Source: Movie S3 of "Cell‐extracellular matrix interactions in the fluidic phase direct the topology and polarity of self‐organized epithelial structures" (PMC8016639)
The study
The authors grow MDCK II (dog kidney epithelial) cells on top of a basement membrane (BM, Matrigel) gel, with no ECM, dilute BM or type I collagen added to the liquid medium, and test how soluble ECM affects cell positioning and apicobasal polarity.

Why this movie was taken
It is the soluble collagen condition (20 µg/mL in the medium), to be compared with no added ECM and with 2% BM. Red is H2B-mCherry (nuclei); green is gp135-GFP (apical marker). The position of green relative to the nuclei is used to judge polarity. Single panel, wide-field epifluorescence; each frame is a maximum-intensity projection of 21 planes 4.5 µm apart, so depth is flattened. One frame every 22 min; 233 frames would span about 85 h. Medium was changed daily. No clock or scale bar.

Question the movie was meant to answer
How do the cells and clusters move and arrange themselves over days with soluble collagen, and where is gp135 relative to the nuclei over time?

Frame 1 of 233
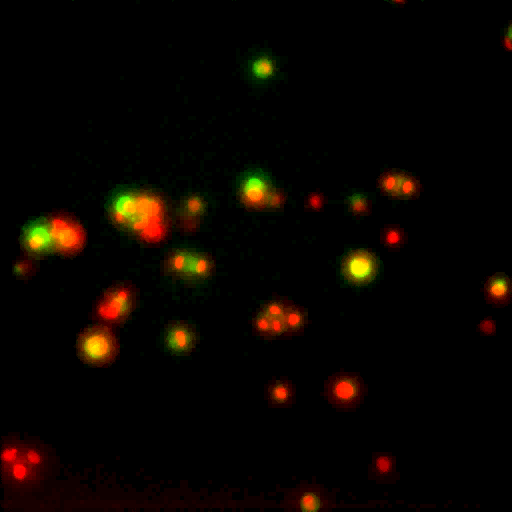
MDCK cells are kidney tubule epithelium: each cell builds an apical surface, rich in the sialomucin gp135 (podocalyxin), opposite the surface that binds matrix. In other MDCK work, integrins sensing laminin or collagen set this axis. Cells embedded in matrix move gp135 from the outer surface to the contact between sister cells, where a lumen opens, whereas clusters in suspension keep gp135 facing the medium. Here the cells rest on a basement membrane gel, so matrix touches them from below, and collagen in the medium (the likely condition) could offer integrins a second cue on the free side. The experiment asks whether that cue changes how cells move, gather and orient.

The population is still dispersed, mostly single cells and small groups, with a few larger clumps whose crowded H2B-mCherry nuclei cannot be counted reliably. Polarity looks mixed. In one two-cell group gp135 lies between the two nuclei, as expected if an apical domain is forming at their shared contact, though the flattened depth could also place it above them. Two larger clumps carry gp135 concentrated on one side, and in several single cells it overlaps the nucleus, which leaves its orientation unresolved. Some cells show little gp135, probably reflecting uneven expression. A single frame cannot reveal movement.

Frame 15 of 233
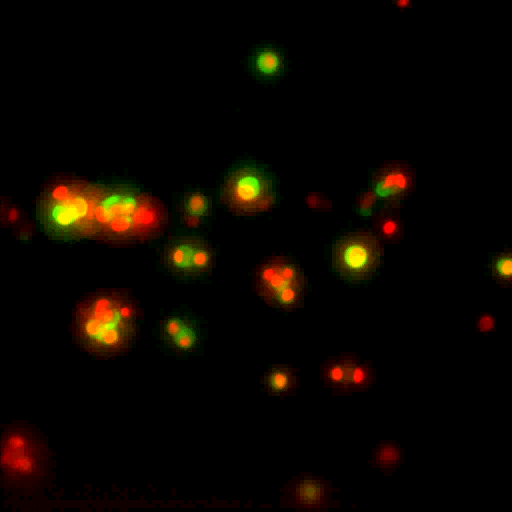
Nearby clumps are joining into larger cell groups, while isolated single cells hardly move. Over about 5 h the two large gp135-bearing clumps close the gap between them and touch, and lower down a gp135-rich cell or small clump meets a neighbour, then rounds up with it into one compact cluster. E-cadherin adhesion and cortical tension probably drive that rounding. What draws clumps together is less clear: traction passed through the gel or bridging by soluble collagen are both possible.

Division probably adds cells too: two bodies with one apparent nucleus each now show two separated nuclei, one early and one late, though overlapping nuclei moving apart could look the same.

The two-cell group keeps gp135 between its nuclei while its axis swings back and forth or rotates, supporting a shared apical domain. The early new pair shows a similar pattern. In the newly compacted cluster gp135 lies among the nuclei, but flattened depth cannot distinguish an internal domain from one on top.

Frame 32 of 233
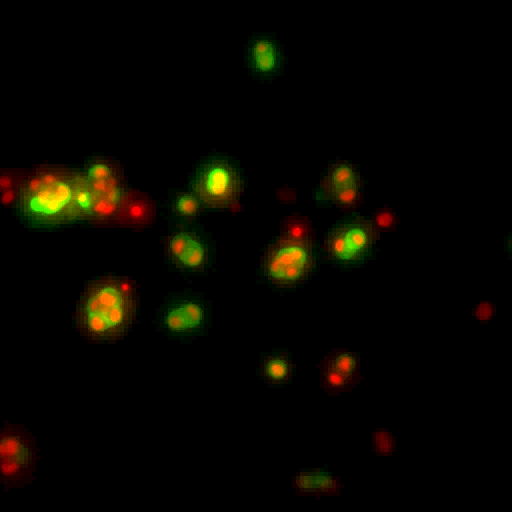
The multicellular clusters are compacting and turning as units, and their gp135 appears to be moving outward. In the cluster that rounded up earlier, a small bright nucleus on its rim circles almost once in about 6 h while the other nuclei reshuffle. This suggests coordinated rotation, probably driven by actomyosin traction on the gel, though that one cell could be crawling around the rim. By the end gp135 wraps this cluster's nuclei, and the central cluster, dim before, gains a similar outline. This favours apical membrane facing the medium, although projection could mimic a rim.

gp135 also now extends around the nuclei in both older pairs, which weakens my earlier reading of an apical domain confined to their contact.

Division probably continues: a gp135-bright cell becomes a pair early, and the uppermost cell follows later. The two big clumps touched but have not merged; they remain distinct, with a bright gp135 spot near their junction. A newly appeared cell has docked on the central cluster without integrating.

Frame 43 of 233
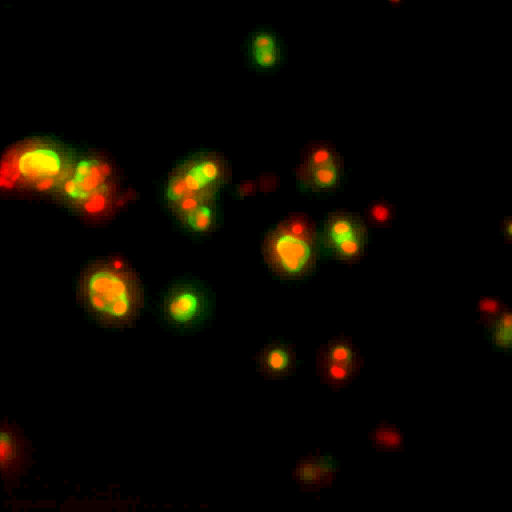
Three neighbouring units are joining into one chain, and the oldest gp135-rich clump is visibly rotating. A small cell links to the gp135-bright body above, then the turning pair below closes on it; by the end their nuclei form one curved row, not yet compacted. The bright body now resolves into two nuclei with gp135 between and around them.

In the large clump, the gp135 cap sweeps from one flank through the underside to the opposite flank, about half a turn in 1.5 h, then reaches the top by about 2 to 2.5 h and stays there. The apical domain is thus carried with the cells, stronger evidence of collective rotation than the rim nucleus, which now barely circles. Actomyosin traction on the gel probably drives this.

At the far right, a lone cell's H2B-mCherry condenses, then splits in two: a clear mitosis. A nucleus beside the second large clump fades into fragments, probably dying, though defocus is possible.

The two compact clusters keep gp135 along their outer contour, supporting medium-facing apical membrane.

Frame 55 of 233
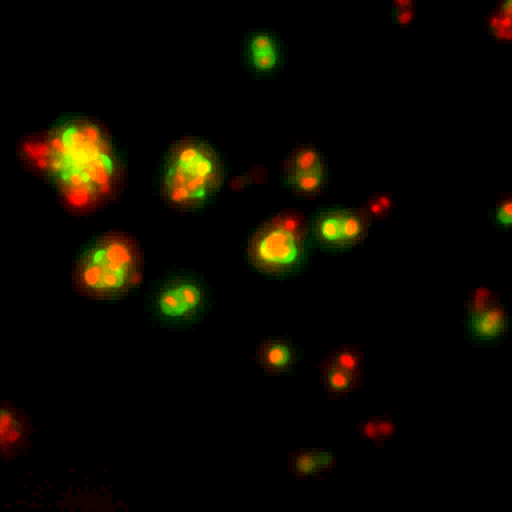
Adhesion is now winning over separateness: the two big clumps, long in contact, fuse into one aggregate. They draw together gradually for about 2 h, then lose the boundary between them and round up by the end, with some nuclei still protruding at the edge. The three-unit chain compacts faster, within about 45 min. Cadherin contacts zippering under cortical actomyosin tension would explain both.

The fused aggregate carries its strongest gp135 over its middle, with many nuclei around it. That could be an internal apical domain or membrane on top. In the lower-left cluster, the outer gp135 contour breaks into patches beside and between nuclei, so my outward-facing reading there is weaker; the central cluster still keeps a partial rim.

Several pairs keep reorienting, probably rotating as doublets. The gp135-bright pair beside the lower-left cluster begins as a single spot and then shows two nuclei again, most simply the old doublet turning from end-on to side-on. The lone cell near the central pair probably divides late, as its nucleus becomes two small bright bodies, though fragmentation is possible.

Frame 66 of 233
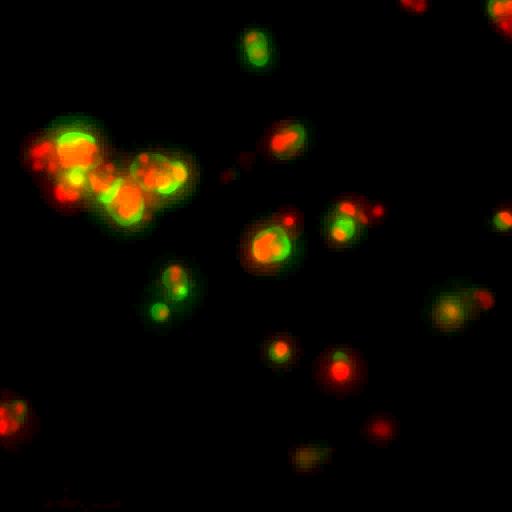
Soluble collagen or not, aggregation now outpaces rounding up: three neighbouring clusters become one chain within about 4 h. The lower-left cluster travels up to the big aggregate and touches it about halfway through. The cluster to the aggregate's right then leans in and joins late, while each unit keeps its own outline. Traction through the gel could draw them together, with cadherin contacts holding them.

Before contact, the right-hand cluster builds a strong gp135 cap on its free flank, and it ends up facing away from the junction. The lower-left cluster's gp135 re-forms a rim, with one band caught against the aggregate. The central cluster's rim also persists, again favouring medium-facing apical membrane. The aggregate now shows separate lobes, one gp135-capped, so my earlier fusion was incomplete and its internal apical domain is less likely.

The gp135-bright pair shows a third nucleus early, probably by division, then stretches and sheds one cell, while gp135 stays bright between the remaining two. Two other pairs end as single nuclear spots, probably by turning end-on.

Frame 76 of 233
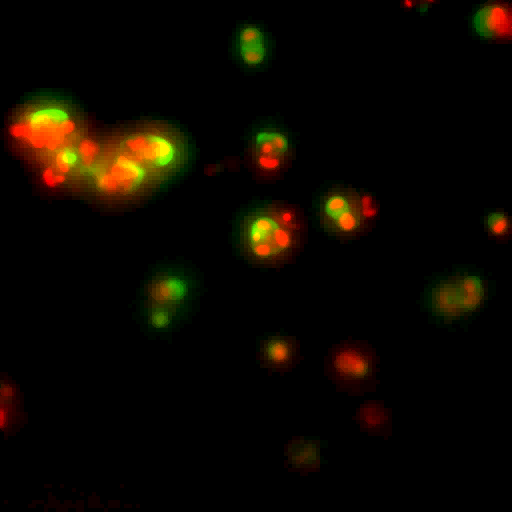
The three-unit chain is rearranging rather than rounding into one mass. Over about 3.7 h its two right-hand clusters press together, while their link to the large aggregate stretches, leaving one conspicuous nucleus and faint gp135 in the narrowed neck. Cadherin adhesion probably holds the chain as the units pull unequally on the gel.

Cell clusters are also carrying gp135 around with them. The rightmost cluster's cap turns toward its neighbour by midway, then swings back to its free flank. The middle cluster loses its outer cap and the band beside the aggregate, and late on shows an arc facing the right cluster; rotation, remodelling or trapped apical membrane could explain this. The aggregate's outer cap persists.

In the central cluster four nuclei separate and gp135 shifts from the right to the opposite side, largely among them, so an outer rim is less clear. The dim far-right pair draws together. Dimming early on is probably defocus, not gp135 loss.

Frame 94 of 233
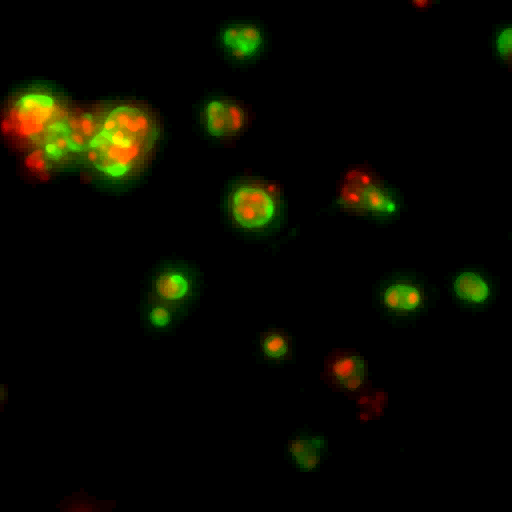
The two right-hand clusters of the chain now fuse and round up, a further step beyond the pressing together seen before. Over about 3 h gp135 gathers into a band where they meet. An outer rim then strengthens around both, and their joint contour becomes compact within the next 2 h or so. Gp135 strands remaining among the nuclei are probably apical membrane caught between the clusters, though overlying membrane could look the same. The neck to the large aggregate persists, so fusion is again incomplete.

In the central cluster, the gp135 cap sweeps from the left flank to the underside, probably by collective rotation, then gp135 spreads into a nearly closed ring outside the nuclei. This restores my medium-facing reading, which had become less clear.

The far-right pair separates, so its earlier approach was transient; its left member later shows two nuclei, and the uppermost pair shows a third, probably by division. Near the bottom, a dim gp135-poor cell's H2B-mCherry breaks into small bodies, suggesting apoptosis.

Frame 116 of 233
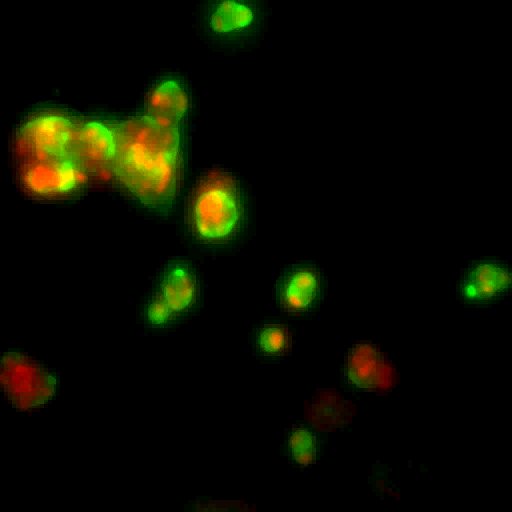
Aggregation speeds up: over about 8 h, small groups cross open gel and join larger ones. The pair right of the chain reaches its shoulder within roughly 5 h, then stays attached as a distinct lobe. The gp135-poor group on the right meets the central cluster around midway; gp135 brightens at their contact, then the two compact, leaving some nuclei outside a strong lower gp135 rim. That band may be apical membrane trapped or overlapping at the junction.

After docking, the chain's right-hand cluster loses its round outline and stretches into a wedge with a straight, gp135-lined free edge. Tension from its neighbours and traction on the gel probably deform it, so its compaction was not final. The gp135-bright pair also moves left, whereas the lone cell nearby barely moves.

The gp135-poor body I called apoptotic moves up to its neighbour and joins it, so it may instead be several living cells, though captured debris is possible. A large, gp135-poor cluster enters from the left, carrying gp135 on its leading flank.

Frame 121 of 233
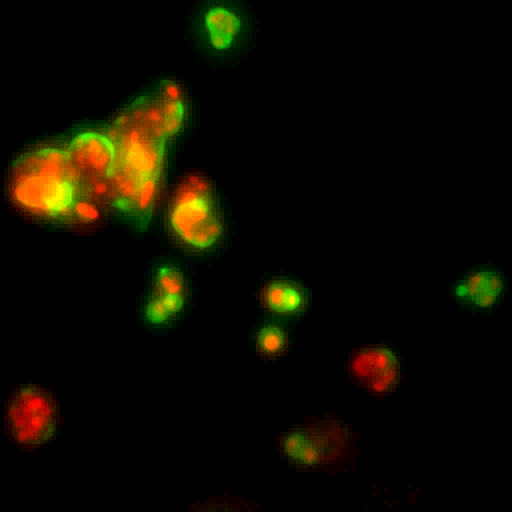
The chain is now consolidating at its junctions. Over about 1.8 h the docked pair stops being a distinct lobe: its waist fills between roughly 45 and 70 min, and gp135-lined membrane forms one sloping edge from it into the wedge. The large aggregate's two nuclear lobes close up too, while the gap to the middle cluster narrows and an elongated nucleus is displaced to the underside of the neck. Cadherin adhesion and actomyosin tension probably drive both.

The middle cluster keeps a sharp gp135 arc along its top and the side facing the wedge. Apical membrane there is probably caught between units, which may slow full fusion.

The central cluster's near-complete gp135 ring opens, leaving a lower rim and a band beneath the upper nuclei. Rotation, or apical membrane trapped when the group joined, could explain this.

The gp135-poor cluster from the left rounds up, and its main gp135 patch swings from the entering flank to the underside within about 45 to 70 min, probably by rotation. It travels mostly downward while the lone cell to the right stays still, so this is not stage drift, and the entering flank was not a lasting leading edge. Near the bottom, a dim cluster drifts onto a gp135-positive pair.

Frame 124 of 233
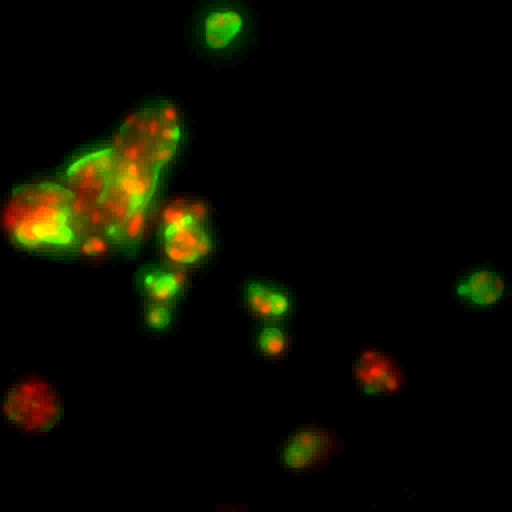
The chain is losing its internal boundaries and moving as one body: over about 66 min it advances toward the central cluster, while the uppermost and far-right groups hardly shift, so this is not stage drift. The middle cluster's domed gp135 arc flattens early and becomes a straight edge from the large aggregate to the wedge. Cortical tension along that apical membrane probably pulls it taut as cadherin contacts draw the units together. Its arm beside the wedge fades but persists, consistent with trapped apical membrane being slowly removed.

In the central cluster, gp135 now nearly encircles the lower nuclei and leaves the upper ones outside. This favours apical membrane retained at the junction between joined groups over simple rotation. The cluster also travels down and almost meets the gp135-bright group, whose lower cell rounds up apart from its partners.

The gp135-poor cluster below the far-right group carries its gp135 patch from the flank to the underside, probably by rotating. The nucleus beneath the neck appears as two, by division or by unmasking a neighbour.

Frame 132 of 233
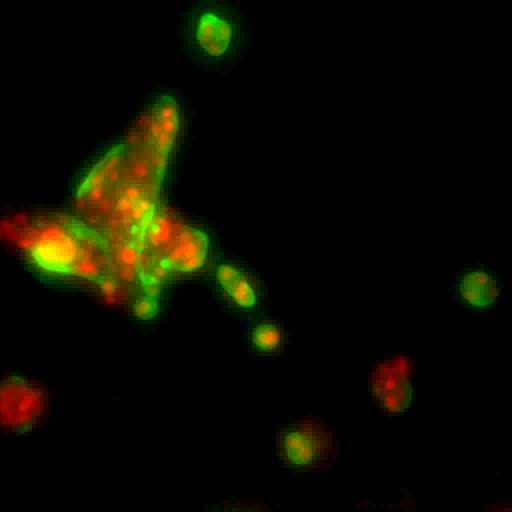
The wedge's outer apical membrane is being buried as clusters dock against it, the clearest support yet for trapped gp135 at junctions. The central cluster reaches the wedge within about 66 min. The wedge's gp135-lined free edge then continues between them as a bright internal seam, while gp135 also lines the central cluster's outer flank. The gp135-bright group joins beneath by about 110 min, and its gp135 becomes continuous with the seam. Cadherin contacts probably form faster than apical membrane is removed.

Tension now appears to reshape the whole mass: the upper lobe tapers, and the nucleus below the neck is drawn into a point trailed by a gp135 strand. The nearby pair stretches toward the mass, leaving its partner cell behind; gp135 outlines both its nuclei.

The gp135-poor cluster's gp135 patch sweeps over the top and down the far flank, strengthening the case for rotation.

A small gp135-positive body leaves the far-right group, and probably the same one reaches the uppermost group by about 110 min. That speed suggests a drifting fragment rather than a crawling cell.

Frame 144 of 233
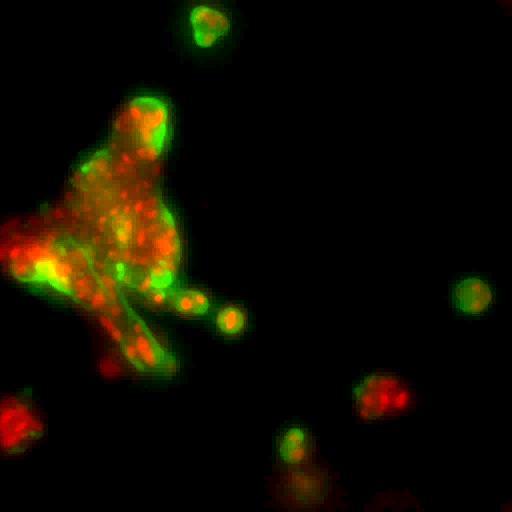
The mass is resolving one buried junction while sending out a new arm. Over about 4.4 h the bright gp135 seam between wedge and central cluster first breaks into patches, within about 1.5 h, then persists as a fainter band until about 3.3 h and is lost as a line by about 4 h, while a continuous gp135 rim forms along their joint free edge. This fits trapped apical membrane being removed, probably by endocytosis, though cell rearrangement could carry it out of register.

From around 3 h, cells on the underside extend as a finger away from the mass. Its nuclei line up and elongate, and long gp135 edges flank them, suggesting a polarized collective strand pulling on the gel. Meanwhile the tapered upper lobe rounds up under a strong gp135 cap, so that stretching was temporary.

The nearby pair gains a third nucleus early, probably by division, and links to the mass as a short chain. Its left-behind partner stays nearly still, then closes most of the gap in the last 45 min.

The gp135-poor cluster's gp135 ends on the opposite flank, again consistent with rotation.

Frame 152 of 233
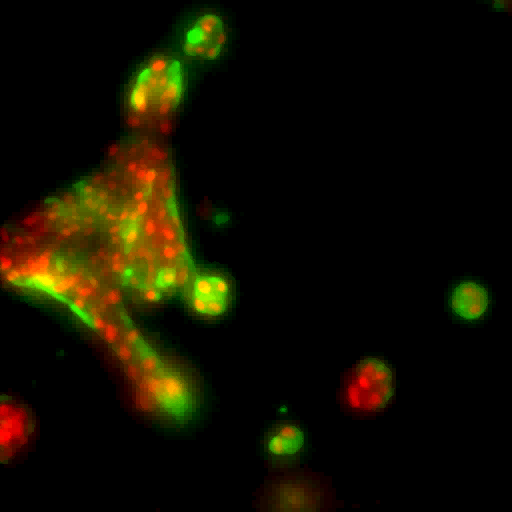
The mass is now pulling itself into a star, with cells drawn out at its corners and its free edges tightened between them. Over about 3 h the underside finger keeps lengthening in single file and its tip blurs late, probably moving out of focus as it sinks or thickens. It ends over the dim gp135-poor body, by contact or overlap. The upper lobe extends toward the uppermost group and its neck thins, so its rounding was temporary. Its gp135 cap splits onto both flanks, leaving a nucleus at the front. Traction on the gel at these tips would explain why the rounded right edge becomes straight, with gp135 still lining it.

The left-behind cell joins the nearby pair within about 20 min, and they then compact into a four-nucleus ball against the mass. gp135 lies between its nuclei and around them, so an internal apical domain remains possible.

In the uppermost group, gp135 concentrates into one bright patch facing the approaching lobe. The inner gp135 strand at the finger's base fades, consistent with removal of buried apical membrane.

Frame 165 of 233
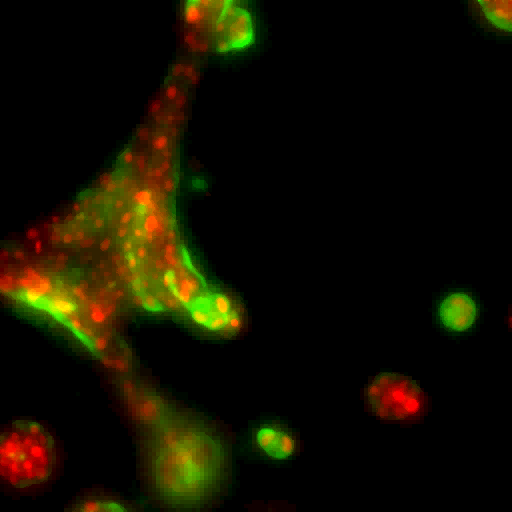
Tension now stretches the mass between distant anchors as its upper arm joins the uppermost group. They touch within about 45 to 90 min. The group's gp135 patch spreads into a ring, and a bright seam then persists at the contact, probably apical membrane trapped there. As the joined tip moves away, its neck becomes a long gp135-poor strand with nuclei strung along it.

The underside finger keeps lengthening, with nuclei in its shaft and a tip that broadens over the first 4 h, probably as cells gather there, though a tip leaving the imaged depth would also spread. The shaft's nuclei then blur within one 22-min step near the end while the rest of the mass stays sharp. That jump is probably a change of focus, so the few, dim nuclei at the end do not show cells leaving the shaft.

The four-nucleus ball merges into the mass as a third corner. A small nucleus protrudes ahead by midway, then is drawn closer again. gp135 ends concentrated among the nuclei, keeping an internal apical domain plausible, while the adjoining free edge stays gp135-lined.

The isolated gp135-ringed group to the right hardly moves, so this is not stage drift.

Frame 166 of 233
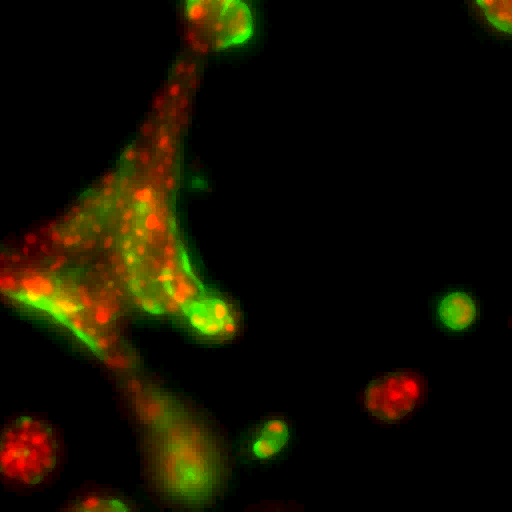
The small groups are spinning in place while the star-shaped mass stays almost unchanged under tension. The gp135-positive pair beside the finger tip turns nearly a quarter turn within 22 min. Its gp135-brighter end stays with the same cell, assuming the shorter turn, so the apical membrane is probably carried around rather than rebuilt. That brightest gp135 caps the outer side of its cell's nucleus, with dimmer signal between the nuclei, which favours medium-facing apical membrane, though flattened depth leaves this uncertain. The gp135-poor cluster farther right also rotates in the flattened view, its two brightest nuclei swinging together up its outer flank. Actomyosin traction on the gel probably drives both turns, since neither group travels far.

The compact corner of the mass draws back slightly while its four nuclei and gp135 keep their arrangement, consistent with continued inward pull. The upper neck and finger remain intact, and the adjoining gp135-lined edges persist, so no anchor has released.

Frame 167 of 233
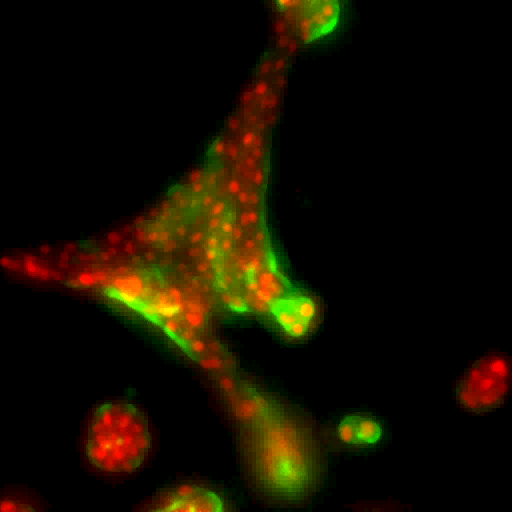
The star-shaped mass keeps its form under tension while one corner compacts. The whole field jumps sideways together, so that shared shift is stage displacement, possibly at a medium change, and groups lost at the right edge did not migrate. Relative to the mass, the compact corner draws inward and its protruding nucleus tucks closer or becomes hidden, continuing the earlier retraction. The upper neck and finger remain intact.

The shift exposes a long left arm, gp135-poor and narrowing with nuclei strung along it, like the upper neck. The mass is therefore probably stretched by another attachment. Nuclei in the finger's shaft look sharper, but its tip stays blurred, supporting a tip that is thicker or at another depth.

The two-cell group turns again. If its gp135-bright end stays with the same cell, it rotates about 130°; a smaller turn with gp135 redistribution is possible. Below the left arm, the gp135-poor cluster carries only thin gp135 patches at its rim, suggesting weak expression and some medium-facing apical membrane.

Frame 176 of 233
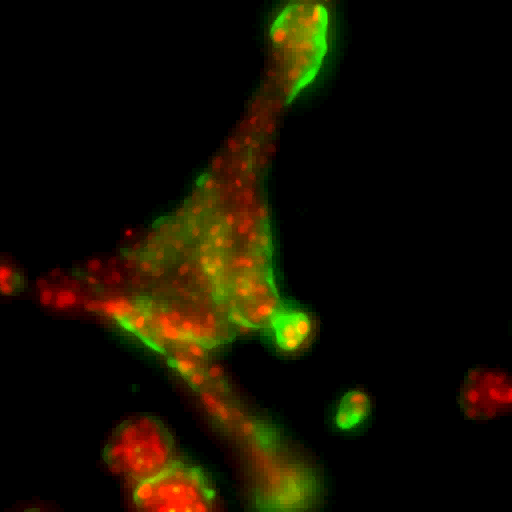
The star-shaped mass now pulls its arms inward, so contraction is winning over anchorage. Over about 3.3 h the upper tip draws steadily toward the body, and the left arm withdraws mainly after about 1.5 h. The left arm now ends bluntly, apart from a separate gp135-poor cluster, which weakens my suggestion of a lasting attachment there; it may have let go or ended freely. Actomyosin shortening along these cell strands, with grip on the gel slipping, would explain both.

The upper tip carries gp135 on both flanks around its nuclei, again favouring medium-facing apical membrane. More nuclei become visible in the finger's shaft, but the shaft also sharpens gradually, so this is probably a return to focus and need not mean cells moving back from the tip. At the finger's base, the gp135-lined edge breaks up while another gp135 band strengthens toward the compact corner.

Below, the gp135-poor cluster meets a gp135-rimmed neighbour by about 3 h, and gp135 lies at their contact, probably apical membrane being trapped again. The isolated pair's gp135-bright end swings back and forth, without a sustained turn.

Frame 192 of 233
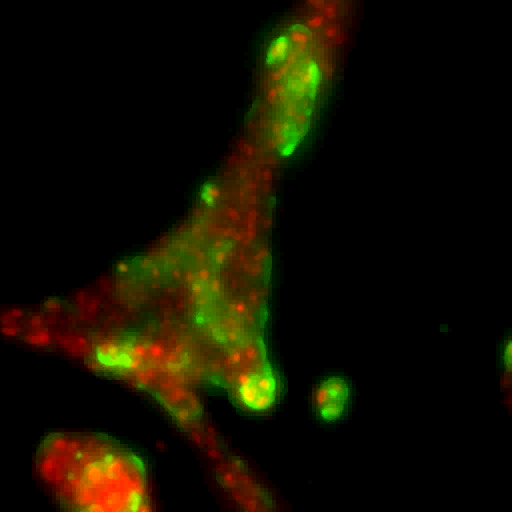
The star-shaped mass gains cells at its ends and travels as a unit, and late in the interval its outer apical edge starts to weaken. Over about 5.9 h the left arm meets the separate gp135-poor cluster within 1 to 2 h, then becomes a continuous nuclear strand leaving the field. A gp135-poor strand also appears beyond the upper gp135 cap, which is therefore no longer an end. That cap lengthens and is carried along with the body, the gap between them hardly changing, so my earlier view of arms simply contracting was too simple. The finger's blurred tip moves out of view. The isolated pair shifts mainly the other way, so this is not stage drift. Unequal traction along the arms probably moves the mass.

Along the mass's right free edge the smooth gp135 line becomes beaded from about 3 h, then dims relative to the interior in the last 1.5 h, an early sign of apical membrane leaving that edge. At the left base, the gp135-lined edge shortens and thickens into a bright patch, probably apical membrane gathered as that edge contracts. The compact corner protrudes less, with gp135 still around its nuclei.

The two lower clusters fuse: their gp135 seam breaks up by about 4 h, leaving internal patches and a partial outer rim. This again fits removal of trapped apical membrane, although its redistribution remains possible.

